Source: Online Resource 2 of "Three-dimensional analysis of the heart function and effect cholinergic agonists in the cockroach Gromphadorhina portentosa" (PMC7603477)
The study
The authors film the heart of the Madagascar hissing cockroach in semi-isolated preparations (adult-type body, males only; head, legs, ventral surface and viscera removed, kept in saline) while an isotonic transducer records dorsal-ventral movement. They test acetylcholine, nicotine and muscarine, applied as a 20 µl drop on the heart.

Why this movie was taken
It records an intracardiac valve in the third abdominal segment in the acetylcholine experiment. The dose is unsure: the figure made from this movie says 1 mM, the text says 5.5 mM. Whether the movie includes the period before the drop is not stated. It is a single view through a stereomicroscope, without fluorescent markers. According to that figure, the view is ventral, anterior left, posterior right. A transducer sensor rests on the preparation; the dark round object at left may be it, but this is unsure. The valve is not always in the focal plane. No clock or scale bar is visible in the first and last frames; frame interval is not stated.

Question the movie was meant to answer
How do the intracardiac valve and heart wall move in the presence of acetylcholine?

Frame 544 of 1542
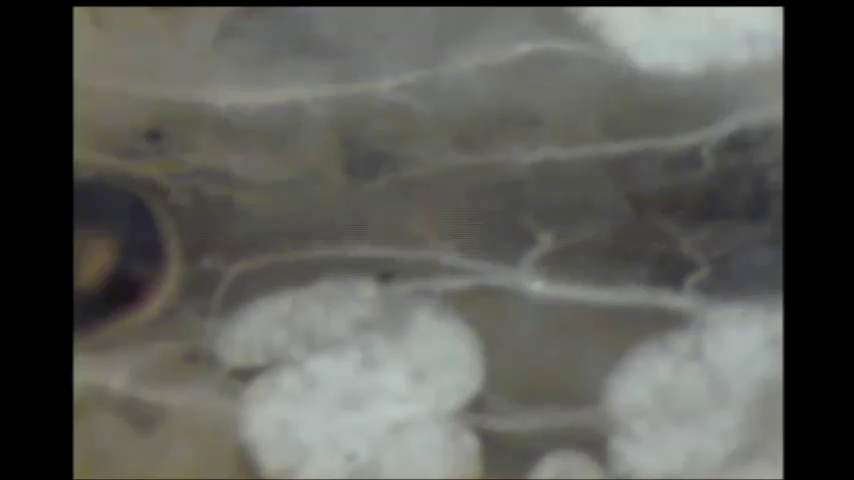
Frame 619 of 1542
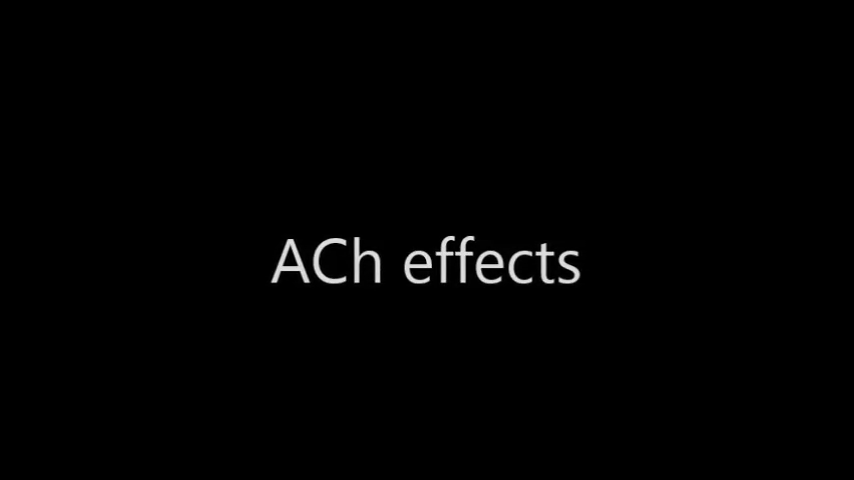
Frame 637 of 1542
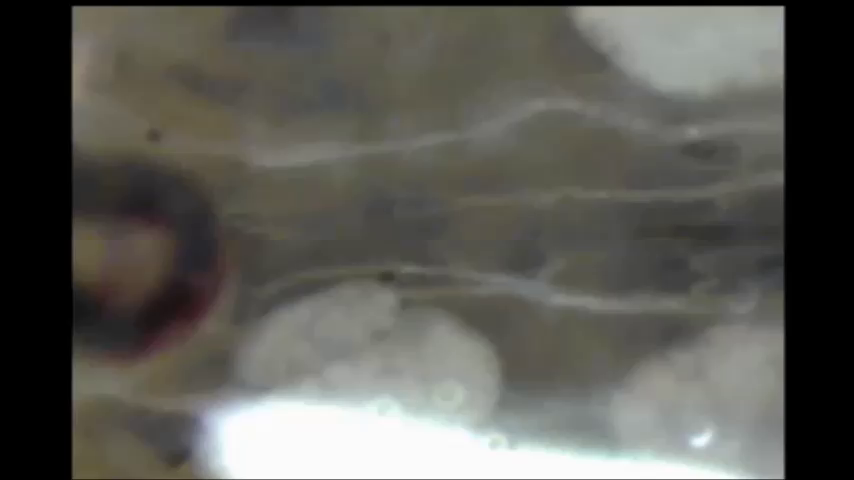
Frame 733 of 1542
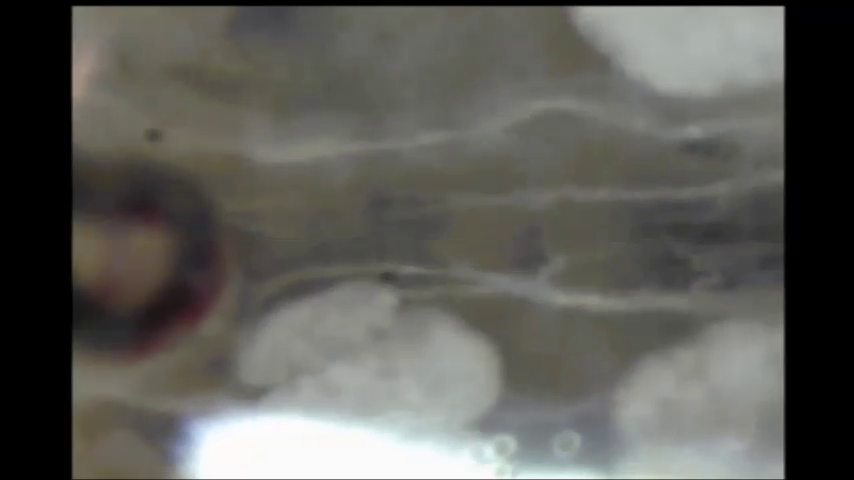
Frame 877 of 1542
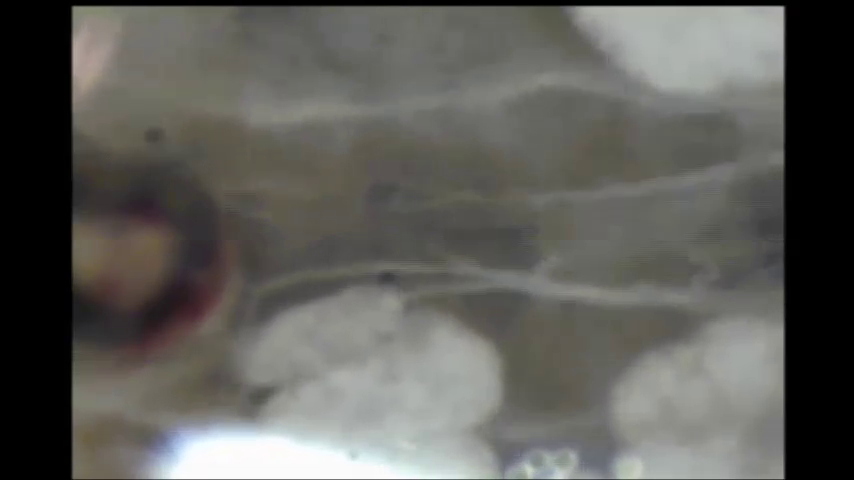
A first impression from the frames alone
The heart is lastingly narrowed and slowly re-widens while the rate keeps rising. When filming resumes, the tracheae are closer at their widest than in control systole, so ordinary systole was not the limit of narrowing. Each beat still moves them by a similar or slightly smaller amount, around a shifted baseline. By 1426-1540 spacing has partly recovered while the period has fallen from 15-16 to about 14.5 frames. The opposite trends are hard to explain by one fading drug effect. Inference: acetylcholine may act on wall or alary-muscle tone and on the pacemaker by separate routes, with tone adapting first. Mechanical displacement by the drop or sensor is a serious rival.

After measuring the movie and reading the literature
Cockroach heart looks narrower after acetylcholine, partly recovers
In one filmed cockroach heart, the two air tubes along it sat about 29% closer together after an acetylcholine drop, then drifted slightly apart while the beat stayed about 40% faster; an unfilmed gap and shifted surrounding tissue mean the cause is unknown.

The cause of this change cannot be settled from the material. There is no saline drop, no second acetylcholine movie, and the change itself happened in an unfilmed gap.

What is seen is clear, in one preparation. I followed the two tracheae along the heart. Before the drug their spacing swung between about 148 and 167 pixels at one column; just after the title, between 103 and 119. All 60 widest points detected after the drug were below the narrowest point in 21 control beats, and a second column agrees. Each beat moved the tracheae by a similar or somewhat smaller amount. Fat lobes kept their size and separation, so the image was not rescaled. About a fifth to a quarter of the lost width returned, then it levelled off. The period fell from about 21 frames to 15.8 and then 14.5, mostly by frame 980. The observation stands, though the late rise in rate is slight.

Several measurements count against a purely cardiac effect. The upper trachea moved 54 pixels and the lower only 3; a fat lobe outside the heart moved 26. The sensor edge shifted about 50 pixels, and a fluid reflection shrank as the heart re-widened. The lobe and outer strand returned in step with the spacing. Passive settling would do this; a contracting heart dragging its neighbours might too.

Nicotine movies help only partly. Both end narrower than control, and neither shows this re-widening. In one, the drop seems to be filmed. Compared with the control block there was no step, only slow narrowing. But the single beat filmed just before the drop was wider than the beats after it, so a step at the drop remains possible. In the other, the field was re-aimed.

The proposal of separate routes for tone and pacemaker is untested. During recovery, width and rate rose together and both flattened, so one process could carry both. I put it at about 8%. Raised contraction as a substantial part of the narrowing is about as likely as mechanical displacement as its main cause; the two can coexist.

The source paper reports part of this: transducer baselines shift after acetylcholine, and it infers a more contracted cavity. Its group data differ: 1 mM slows the beat with little width change, and 5.5 mM speeds it and widens the heart. This movie is faster and narrower. What remains new is the size and course of narrowing in one preparation, and that mismatch. Older Periplaneta papers were not available and may already cover it.

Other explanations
1. Mechanical settling: drop, fluid or handling pushed tissue inward and it relaxed; main cause about 45% (overlaps with the best explanation). FOR: upper fat lobe and outer strand return by about 32% and 28%, like the upper trachea's 26% (medians); lobe against spacing r=-0.97; glare fell from 17009 to about 3300 px, r=-0.90 with spacing at x=620, -0.73 at x=680 wait-free of any causal test (whole-trend correlations only); in Online Resource 3 the single pre-drop beat is wider than the beats after the drop. AGAINST: correlated monotonic trends are weak evidence; glare is nearly flat after frame 1087 while spacing still rises slightly; a contracting heart would also drag its neighbours.
2. Sensor displacement alone (about 10%). FOR: edge jumps from 166 to 216 px at the cut. AGAINST: it creeps on the same way to 233 while spacing reverses.
3. Zoom or refraction (<5%): lobe size and gap unchanged.
4. Incomplete relaxation from faster beating as sole cause (about 5%): the narrow end also fell by 45 px and spacing grew as rate rose.
5. Stretch speeds the heart during re-widening (about 10%, inference, no test): fits the late co-variation, not the initial jump.

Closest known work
Nearest, opened: PMC7603477 (the source). Same: ACh baseline shift and 'more contracted' cavity; a minor fall in opening at 1 mM ACh; about 20% lower opening with 5.3 µM nicotine; transient fall and recovery with 0.01 mM muscarine; faster beat at 5.5 mM ACh. Different: 5.5 mM ACh is reported to widen the heart, and no within-preparation width course is given. Left as new: only the size and time course of narrowing and partial recovery in one preparation, cause unassigned. It cites Miller & Metcalf 1968 and Collins & Miller 1977 on Periplaneta; not available here, not opened, and they may hold this result. PMC6337577 (cardioactive peptides, Drosophila): opened by word search only, no match for acetylcholine or heart diameter. PMC11213956 (insecticide on bee heart): listing only, not opened. Seven searches gave no closer open paper.

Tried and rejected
Hidden splices after the title: brightness steps but continuous frames. Zoom change: lobe widths unchanged. Narrowing simply following the sensor: rejected for recovery, not for the cut. My first reading that the filmed nicotine drop caused no step is withdrawn: it holds against the control block but not against the one beat just before the drop. Top/bottom sensor edges and lower-left lobe edge were too noisy; the lower-right lobe track was noisy in control. In Online Resource 3 two of three trace pairs jumped between structures, and the kept pair joins different columns (x=300 and 580), so it is a proxy for width. Rates in Hz not computed: frame interval not stated. The tool budget is used up, so no further test could be run.

